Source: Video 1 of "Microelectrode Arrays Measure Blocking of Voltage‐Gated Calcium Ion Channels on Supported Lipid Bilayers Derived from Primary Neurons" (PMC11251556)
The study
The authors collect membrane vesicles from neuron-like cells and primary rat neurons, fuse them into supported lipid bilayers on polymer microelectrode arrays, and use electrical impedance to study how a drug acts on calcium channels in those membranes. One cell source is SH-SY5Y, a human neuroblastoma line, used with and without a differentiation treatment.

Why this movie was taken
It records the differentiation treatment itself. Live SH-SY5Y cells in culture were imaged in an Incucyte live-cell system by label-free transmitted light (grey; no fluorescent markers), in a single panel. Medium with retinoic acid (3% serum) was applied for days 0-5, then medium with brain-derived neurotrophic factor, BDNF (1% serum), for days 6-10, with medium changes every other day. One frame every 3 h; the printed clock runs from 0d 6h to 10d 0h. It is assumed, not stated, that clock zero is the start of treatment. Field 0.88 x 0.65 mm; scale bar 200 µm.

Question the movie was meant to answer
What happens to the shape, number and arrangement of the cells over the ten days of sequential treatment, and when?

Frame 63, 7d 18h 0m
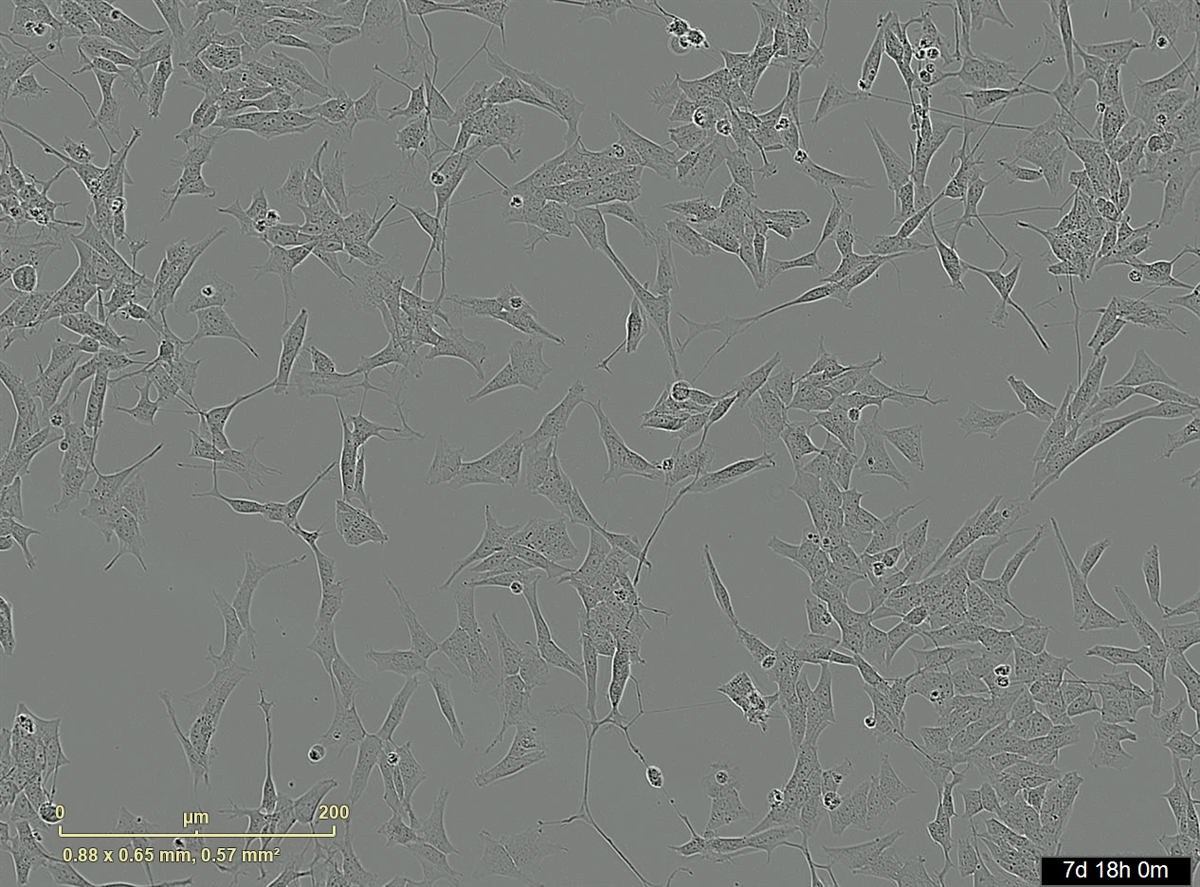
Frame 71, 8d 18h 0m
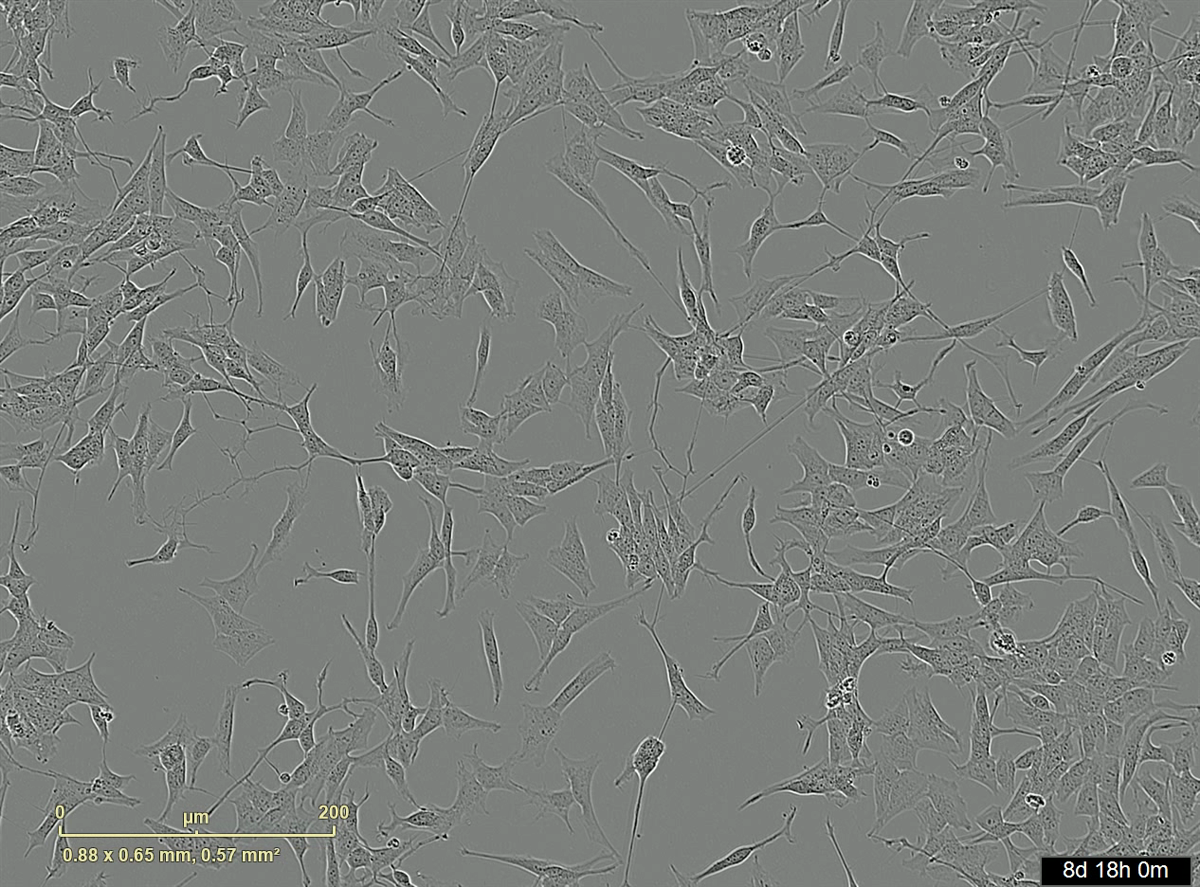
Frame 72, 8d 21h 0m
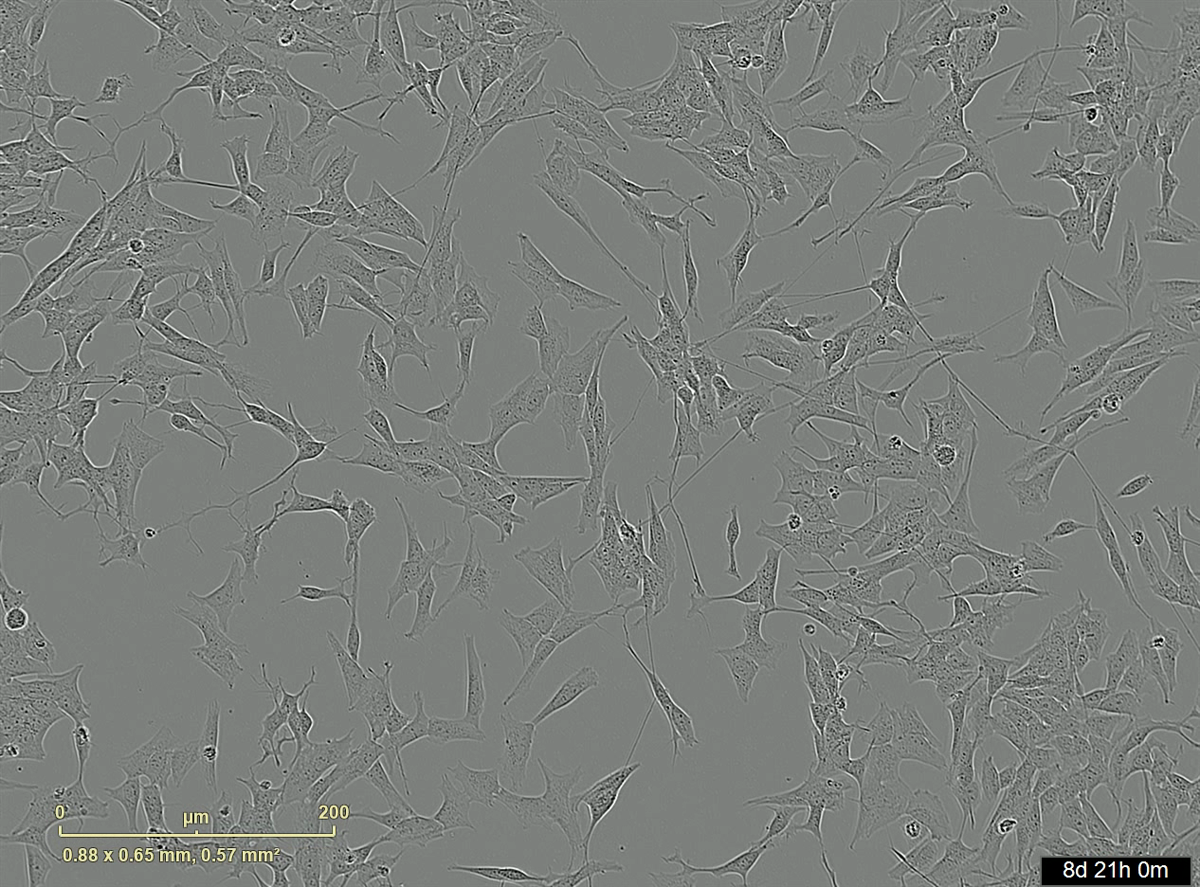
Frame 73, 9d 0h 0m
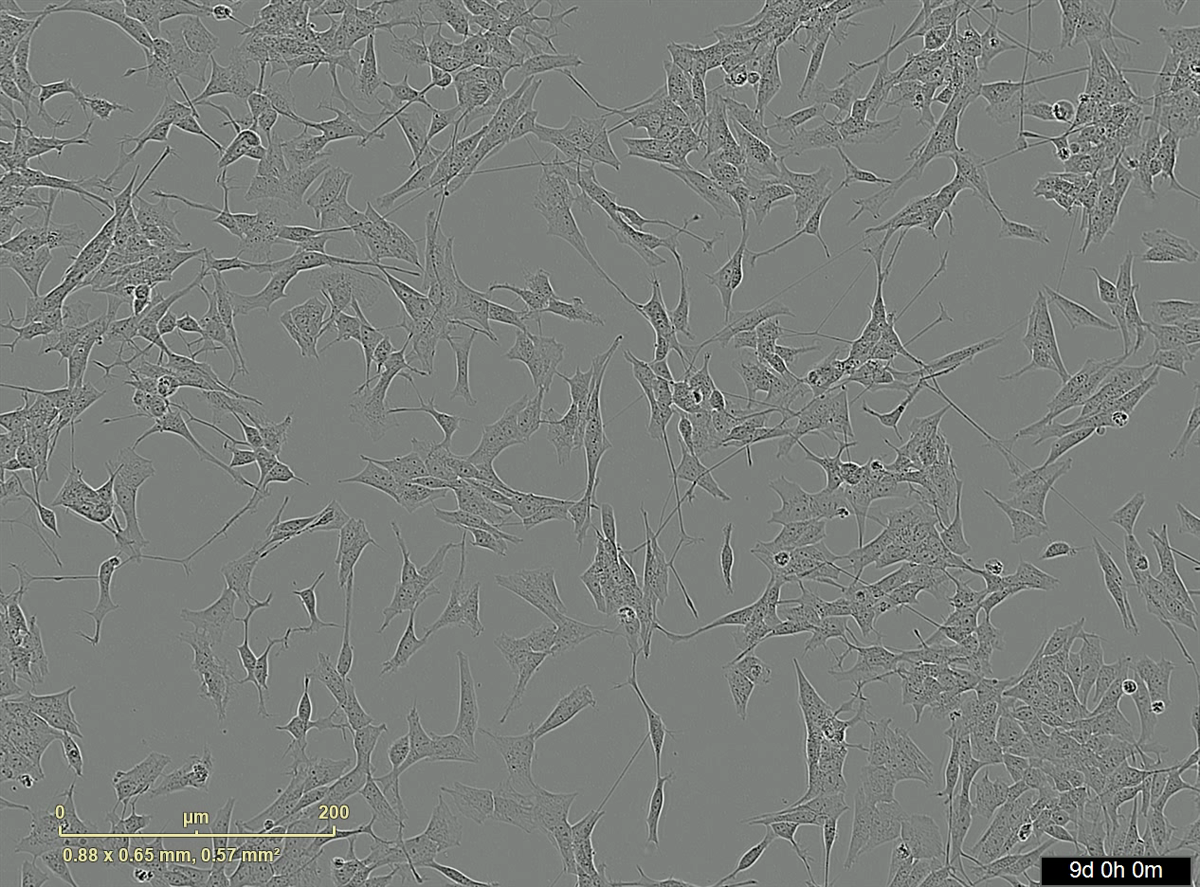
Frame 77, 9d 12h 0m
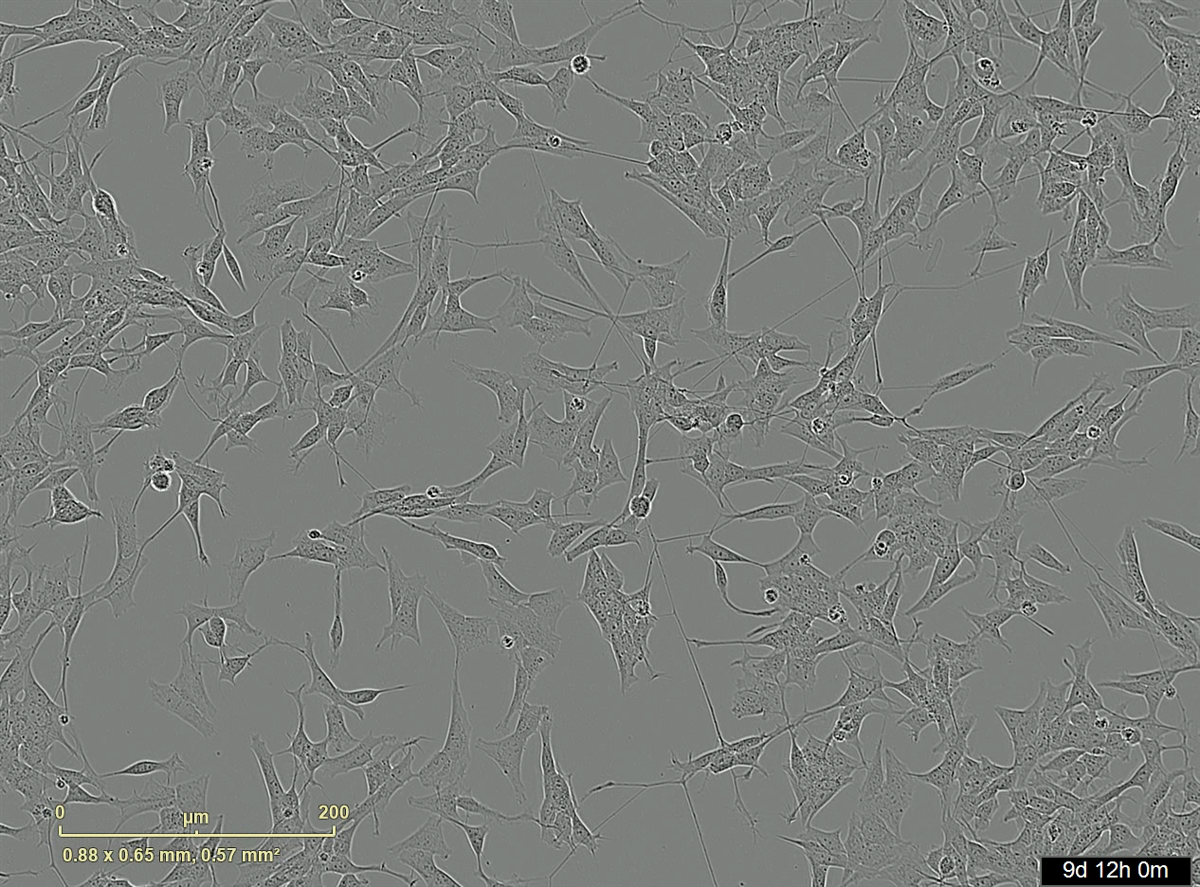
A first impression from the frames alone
Field filling resumes after retinoic acid is probably withdrawn, despite lower serum. Seen, from the notes: cover stays near 40-44% until about day 7, then reaches 54% by 8d 18h and about 60% by 10d. Established: retinoic acid-induced slowing of neuroblastoma growth can be at least partly reversible, and BDNF-TrkB can support survival. Inference: the late rise, one to two days after the likely medium switch, could be cells escaping retinoic acid restraint and re-entering the cycle. BDNF-supported survival, immigration or flattening are alternatives. A drop to 1% serum would not by itself be expected to speed growth.

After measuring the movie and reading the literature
Nerve-like tumour cells multiply again after treatment switch
After about four days in which the cell layer barely grew under retinoic acid, the number of neuroblastoma cells in one filmed field rises by roughly half in the four days after the medium is changed to one with BDNF; the paper's own confluency graph shows a smaller rise without commenting on it.

What cannot be settled comes first. Whether the cells escape retinoic acid restraint needs a proliferation marker and arms that separate retinoic acid, BDNF, serum and basal medium. None exists in this movie, the two other movies or Figure 2b, so the cause is untested.

The rise itself is seen. In this one field, texture segmentation gives cover near 50% from day 1.5 to day 6, 56.5% at day 8 and 70% at day 10, at 4 of 4 fixed thresholds; a noise-scaled threshold did not show it and was discarded. Cover gains in 4 of 4 quadrants. Rough by-eye counts go from about 377 cells at day 6 to about 573 at day 10, while the left half is level between day 3 (161) and day 6 (147). Counts rise at least as much as cover, which argues against flattening alone. But they are unblinded, and uneven: x1.8 on the left, x1.34 on the right, so movement across the field or its edge may add to the effect.

Division is likely but not proven. Four of five round cells picked after day 8 were no longer round at that place 3 h later, without obvious debris; one is unresolved, no daughters were traced, and a day 5 cell behaved similarly. Bright round objects fall from 135 on day 5-6 to 56 on day 6-7. That fits reduced death, or debris washed away at the medium change, as well as renewed division.

Methods confirm retinoic acid at days 0, 2 and 4 and none listed from day 6. They also show that the BDNF medium contains Neurobasal and B-27, so lower serum is not simply poorer medium. Cells replenished with retinoic acid to day 9 stayed stationary in another study (PMC10233976), which fits release from retinoic acid. Yet BDNF at the same dose opposed its growth inhibition while it was still present (PMC4824837). Timing does not decide: the cover break is near day 7, but the paper's curve has a transient step at day 6 and a sustained rise from the day 8 feed.

The source already plots this. Figure 2b shows the differentiating cultures climbing from about 145% at day 8 to 168% at day 10, a gain of about x1.2 since day 6 against x1.39 here. The text mentions only slowed proliferation. Its control saturates after day 7.

Verdict: a real late rise, already plotted though not discussed, with an ordinary explanation. Retinoic acid withdrawal as a main cause stands at 0.4. Nuclear counts and EdU from day 6, crossing retinoic acid with BDNF in one fixed Neurobasal/B-27 base, would decide.

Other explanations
BDNF-TrkB growth or survival support: about 0.4 as a major contributor. For: PMC4824837. Against: nothing here; no BDNF-free arm.
Less death or loss rather than more division: about 0.4 as a contributor. For: bright round objects per day (ring score above 32) were 171 on day 3-4, 70 on day 4-5 and 135 on day 5-6, then 56, 73, 88 and 111 on days 6-10, so they drop at the switch while cells increase. Against: the detector mixes dead, rounded and dividing cells, the counts climb again to day 10, and the day 6 wash may simply clear debris.
B-27/Neurobasal or fresh medium: about 0.3 as a contributor. For: Methods; Figure 2b shows small rises after feeds near days 2, 4, 6 and 8. Against: earlier bumps reverse within two days, the last does not.
Spreading or flattening as sole cause: about 0.07; counts rise at least as much as cover, within rough error.
Immigration or relocation: about 0.1 as sole cause, 0.3 as a contributor. For: left half x1.8, right half x1.34. Against: 4 of 4 quadrants gain and Figure 2b rises. Edge flux not measured.
Segmentation or focus artefact as sole cause: under 0.05.
Outgrowth of RA-resistant substrate-adherent cells: about 0.2; the movie cannot identify cell types.

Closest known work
Nearest: PMC4824837 (opened). SH-SY5Y nuclei counts at day 10; RA alone lowers the count significantly, RA with BDNF (from day 4) does not, and the authors say BDNF opposes RA growth inhibition. Same: line, drugs, doses (10 µM, 50 ng/mL), ten days. Differs: RA is continued, endpoint only. Left as new here: only the time course of the upturn after RA is dropped, which Figure 2b of the source already plots.
PMC10233976 (opened): real-time impedance with RA replenished to day 9; growth becomes stationary. Differs: no withdrawal, no BDNF.
PMC11534981 (opened): ten-day protocol keeping RA with BDNF; no growth curve in the passages read.
PMC12604937 (opened): RA/BDNF/dbcAMP protocol; reports complete arrest in serum-free medium from day 7. 
PMC7618569, PMC12553970 (opened by keyword): no passage on regrowth after RA removal found.
No direct RA-washout regrowth paper was found in the searches; reversibility of RA arrest is general knowledge here, not tested.

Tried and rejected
Noise-scaled segmentation threshold: followed the noise floor (66-90%) and showed no late rise; discarded. Frame registration: correlation peaks only 0.01-0.08, so drift and edge flux could not be measured. Ring detector for mitoses: mixes dying, rounded and dividing cells, so no division rate was taken; a first version returned nothing. Following round cells: 6 hand-picked locations, no daughters traced. Other movies as controls: too short. A lag of 'one to two days after the switch': cover breaks near day 7, left-half counts are already up x1.33 by day 8, Figure 2b has a transient day 6 step and a sustained rise from day 8, so the lag is not defined. An earlier statement of mine that round objects do not fall late was wrong: they drop at day 6.

